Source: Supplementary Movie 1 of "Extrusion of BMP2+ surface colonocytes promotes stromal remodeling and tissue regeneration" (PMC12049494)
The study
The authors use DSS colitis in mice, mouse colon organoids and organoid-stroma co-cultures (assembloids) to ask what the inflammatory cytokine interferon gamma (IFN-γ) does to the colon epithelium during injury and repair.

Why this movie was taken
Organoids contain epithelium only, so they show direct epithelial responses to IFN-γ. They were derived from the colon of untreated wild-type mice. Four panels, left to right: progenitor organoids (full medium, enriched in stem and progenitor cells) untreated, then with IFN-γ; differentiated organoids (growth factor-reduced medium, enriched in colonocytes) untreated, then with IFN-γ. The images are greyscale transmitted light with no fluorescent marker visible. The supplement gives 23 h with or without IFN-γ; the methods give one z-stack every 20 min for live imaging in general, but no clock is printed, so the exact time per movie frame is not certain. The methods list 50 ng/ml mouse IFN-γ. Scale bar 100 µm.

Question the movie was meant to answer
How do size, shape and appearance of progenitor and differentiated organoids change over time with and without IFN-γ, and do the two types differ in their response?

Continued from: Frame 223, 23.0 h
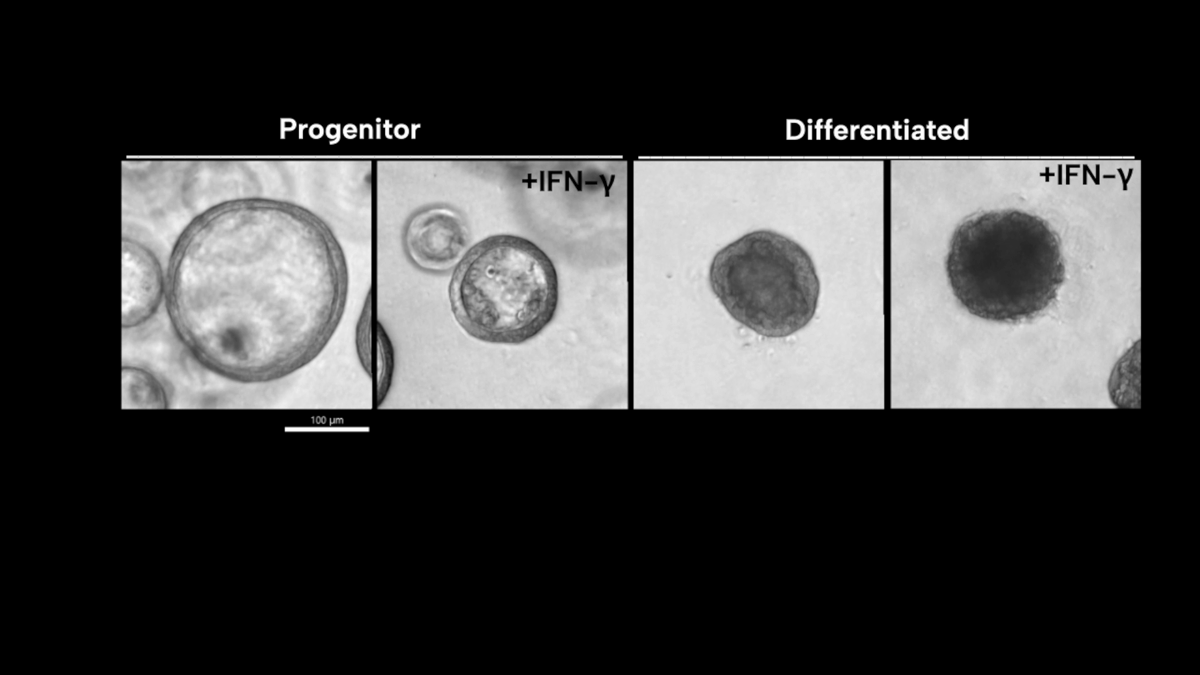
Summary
Each organoid is a closed colon epithelium around a lumen, so responses to added IFN-γ must be epithelial. Progenitor cysts probably grow by transporting ions and water into the lumen, with some division. The untreated cyst widened from about 125 to 220 µm over 23 h. The treated cyst also kept a closed wall and widened from about 89 to 130 µm, nearly pausing between 6 and 12 h, while dark bodies, probably extruded cells, collected in its lumen, clustering by 9.3 h and forming granular deposits from about 17 h. The control lumen gained a few bodies and one dark mass from about 14 h, possibly pooled shed cells.

The treated colonocytes held their size for about 9 h, but from about 5 h their wall became striated and their dark core spread, covering over 60% of the organoid by 12.4 h. The organoid then compacted, about 12% narrower than at the start by 18.6 h, with wall and lumen merging into one dark mass. Near 20 h it abruptly widened back to about its starting width and granular material appeared outside. By 23.0 h it was opaque with a ragged, bumpy edge, probably from dying or detaching cells. The untreated colonocytes narrowed by roughly 7% and their core widened slowly, but they stayed smooth and layered.

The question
The movie answers this partly. The two types differ visibly: the treated differentiated organoid darkens and compacts (12.4 and 18.6 h), then loses its smooth surface (23.0 h), while its control remains intact. The treated progenitor cyst stays closed and expanding in the same frames, with more widespread luminal debris than its control. It gained about 46% in diameter against about 75% untreated, and a smaller treated neighbour about 40%, but both started smaller, so slowed growth is only suggested. Greater colonocyte sensitivity is supported here, and in human small-bowel organoids IFN-γ alone killed enterocytes in particular (PMC11994596). Progenitors are not always spared: in the study's two other movies, one treated progenitor cyst does not enlarge while its control grows, and another shrinks by about a fifth around 3–4 h and fills with the apoptosis stain. One main organoid per condition cannot show how general the difference is, and without markers this movie cannot establish cell death, its pathway, or dependence on IFN-γ receptor signalling.

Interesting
1. Colonocytes darken, then compact for hours before sudden failure. IFN-γ might first induce contraction or death genes, with collapse once enough cells are affected. The sequence is fairly certain, the cause is not. Test with caspase and membrane-permeability reporters, JAK, caspase and myosin inhibitors, and IFN-γ washout at different times.

2. Treated progenitor epithelium accumulates luminal bodies while still inflating, and one body pushes into the lumen from the wall at 13.7–14.4 h. Neighbours may seal the sheet as cells are extruded, preserving the barrier. Continued inflation is clear, cell origin only probable. Test with mosaic membrane labels, cleaved caspase-3 staining and fluorescent dextran, counting events across many organoids.

3. Untreated progenitor cysts rupture, recover and fuse. A corner cyst bursts at 2.8–3.1 h and is round again by 4.7 h; the lower of two touching cysts collapses by 4.4 h, refills by 9.3 h, and the seam between the pair disappears by 18.6 h. I am fairly sure of the sequence, though the cysts are only partly in view. Test with wide-field tracking and luminal dye, asking whether IFN-γ slows resealing.

